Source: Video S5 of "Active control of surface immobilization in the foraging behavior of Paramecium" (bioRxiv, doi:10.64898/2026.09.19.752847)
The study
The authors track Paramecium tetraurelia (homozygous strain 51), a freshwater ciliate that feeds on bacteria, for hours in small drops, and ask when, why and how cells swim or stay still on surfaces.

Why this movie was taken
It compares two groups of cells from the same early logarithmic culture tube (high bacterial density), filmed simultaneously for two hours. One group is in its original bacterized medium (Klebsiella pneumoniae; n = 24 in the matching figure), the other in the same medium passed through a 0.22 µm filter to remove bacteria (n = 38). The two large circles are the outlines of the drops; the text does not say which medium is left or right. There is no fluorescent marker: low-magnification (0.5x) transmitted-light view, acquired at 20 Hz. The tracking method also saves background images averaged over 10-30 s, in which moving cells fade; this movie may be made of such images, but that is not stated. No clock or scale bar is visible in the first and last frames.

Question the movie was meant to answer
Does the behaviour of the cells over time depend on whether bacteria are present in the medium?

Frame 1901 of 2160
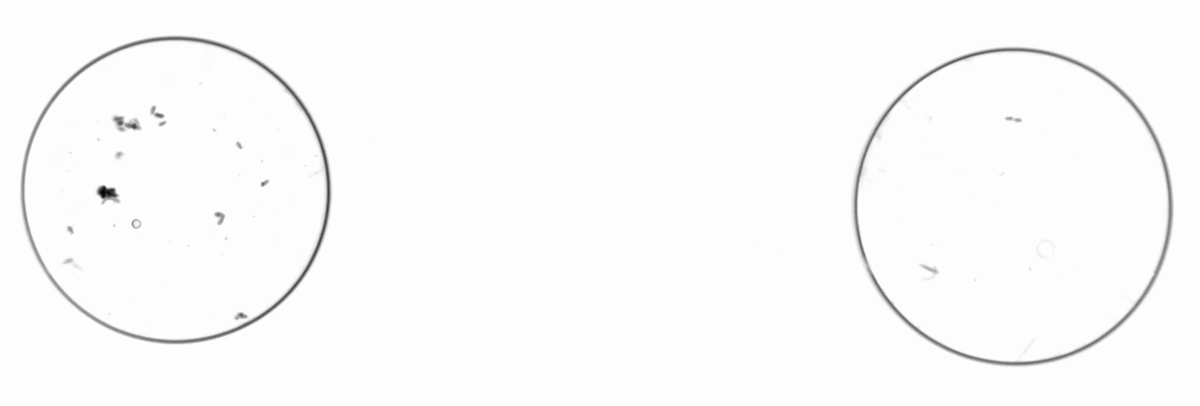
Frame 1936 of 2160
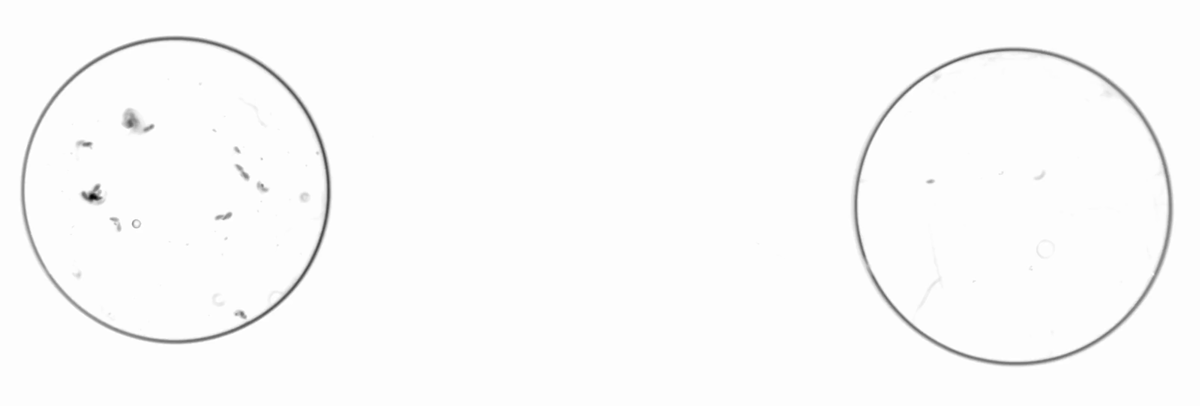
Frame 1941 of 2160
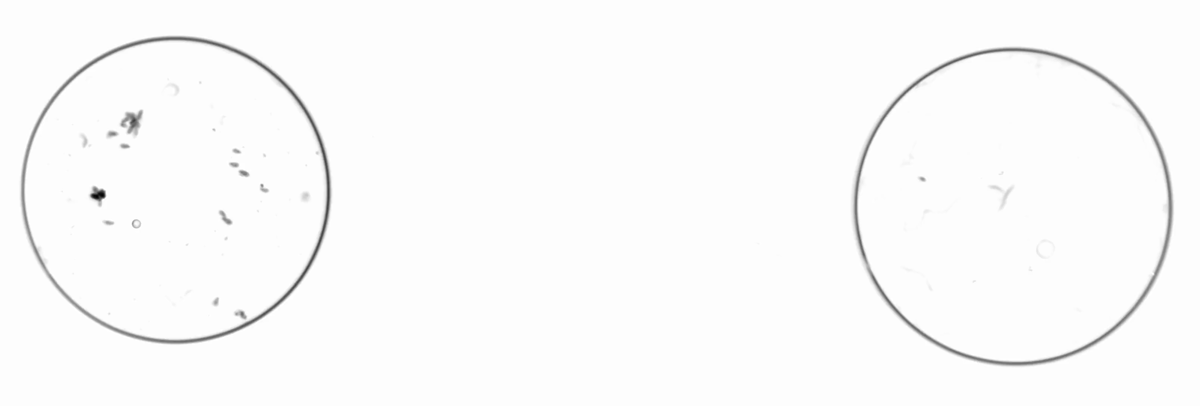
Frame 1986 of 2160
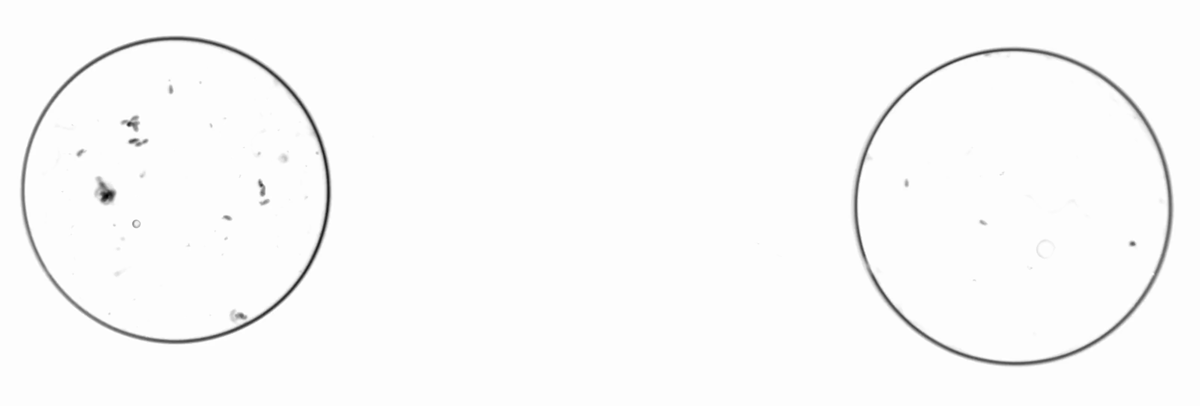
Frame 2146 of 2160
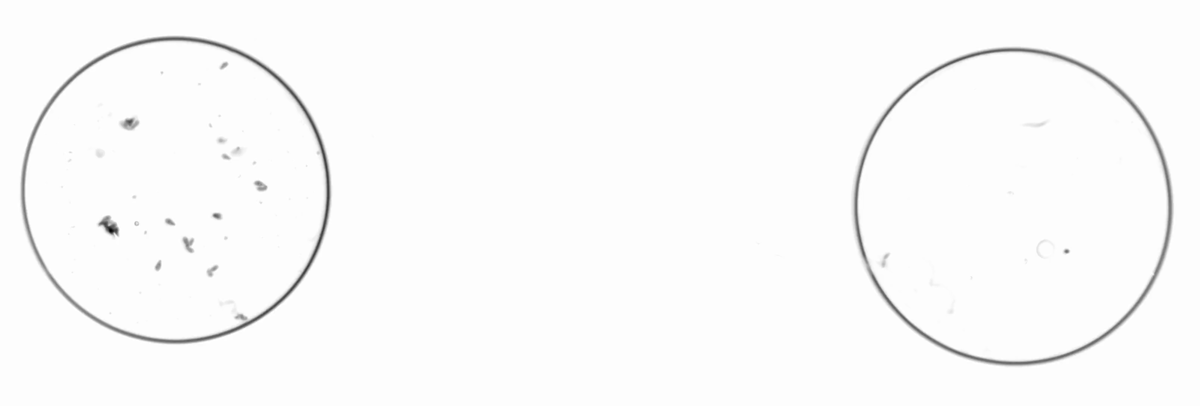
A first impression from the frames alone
Groups alternate between still rosette and spinning wheel. The upper group becomes a round blurred disc with a dark centre at 1848, is resolved again at 1901, is a swirl at 1936 and a sharp rosette at 1941. The clump by the bubble becomes a smooth round mass at 1971, and the small arc becomes a swirl at 2156. Groups survive these episodes in place. Inference: the whole group may rotate when the members' ciliary thrusts have a net tangential component, or cells may orbit one another. Collective rotation of settled ciliates on shared material would be worth describing in its own right.

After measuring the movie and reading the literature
Feeding Paramecium clusters intermittently blur in place
In one drop of bacteria-rich medium, clusters of settled Paramecium several times blurred into round discs in time-averaged images and sharpened again near the same place, so their members moved on the spot, but whether any cluster spins like a wheel could not be tested.

The test this idea needs, the sense of rotation within an episode, could not be run: every frame appears to be an average over many seconds (Methods: 10-30 s). What can be checked is the blurring. In the drop with bacteria, Paramecium settle and gather in clusters, and in 4 of 4 cases named by the first reader a cluster or part of one is blurred as described. The upper group is a disc at 1849 and 1933 and resolved at 1853 and 1941. The clump near the bubble is round from 1965 to 1981, about 80 s. A late swirl is visible at 2157. Other cells and the bubble stay sharp, which speaks against focus or drift.

Fig 1G, taken at 1 h, matches frame 721. The file therefore covers about 3 h, and these episodes come after the 2 h the paper plots. Round detections of three or more cells rise to 25 of 309 in the last sixth of the file, against 0-3 in each of the first four-sixths and 9 of 329 in the fifth. These are upper bounds, since some hits are compact still clusters.

The evidence on mechanism is mixed. Motion around a centre is favoured by annuli at 1725 and 2109, an arc at 1841 and a shoulder in 1933. Yet 7 of 10 large-disc profiles fall smoothly, as plain jitter would give. The darkness of a group, in cell equivalents, changes through three cases (for example 1.9, 3.7, 1.8), so members seem to join and leave; in two others it is nearly steady, as rotation of a whole group would give.

Other movies do not supply the missing case. In 0 of 3 opened was there a convincing wheel of three or more cells. S4 has small discs only. S3 shows V-shaped contacts of 2-3 cells moving along for up to about 5 s, and a probable single cell turning on one spot, found there in 21 of 30 samples.

The best-supported reading is that some cells turn or circle near the same spot while others join or leave (about 55%). Rotation of whole groups and uncoordinated jitter are about 20% each. Restarted cilia or shared material as causes are untested.

The paper reports clusters; their alternation was not found in its text or Fig 1. The nearest paper opened, PMC10300678, cites rotating clusters of droplets at a boundary. What remains as new is reversible blurring of feeding Paramecium clusters in one drop.

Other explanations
1. Rotation of the whole group, about 20%. For: the pair-site disc has about the same radius of gyration as the still pair (5.23-5.82 against 5.66 px); nearly steady content at 2145-2153; a smooth clump for about 80 s. Against: content changes in 3 cases; the ring at 1841 spreads wider than the resolved group at 1853. Direct test not possible.
2. Uncoordinated jitter or exchange of members, about 20%. For: 7 of 10 large-disc profiles fall smoothly. Against: 2 annuli, the arc and the shoulder need motion around a centre.
3. Focus, drift or display artefact, about 5%. Against: neighbouring cells, specks and the bubble stay sharp in the same frames. Near-black display does hide the inside of the clump.

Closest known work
Nearest paper opened: PMC10300678 (passages read), theory of squirmers at walls; its introduction cites droplet clusters at a boundary that sometimes rotate. Same: self-propelled bodies clustered at a surface. Differs: droplets; there the rotation was observed, here it is not shown. Left as new: reversible in-place blurring of feeding Paramecium clusters.
Abstracts only, not opened: PMC7616083, choanoflagellate colonies moved by summed uncorrelated flagella, but permanently adhered and free swimming; PMC6284593, single P. caudatum sliding on interfaces; PMC10206458, P. tetraurelia meeting pillars.
Seven searches returned no rotating cluster of Paramecium; open PMC titles and abstracts only.

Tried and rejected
Duplicate frames: none among those kept. Averaging interval from step sizes: all classes equal (0.67-0.69), which does not fix it. Roundness as a wheel counter: rejected as a strict count; it passes the bubble (excluded) and compact resolved clusters. Rigid rotation by comparing disc and flanking profiles: inconclusive, since content differs in some cases and not in others. Angular speed and handedness: not possible from averages; S3 is another drop, and at 0.5 s sampling the sense of turning is ambiguous. Tests still needed: original 20 Hz images of these episodes (the Methods say raw images are deleted, but thresholded ones are saved).

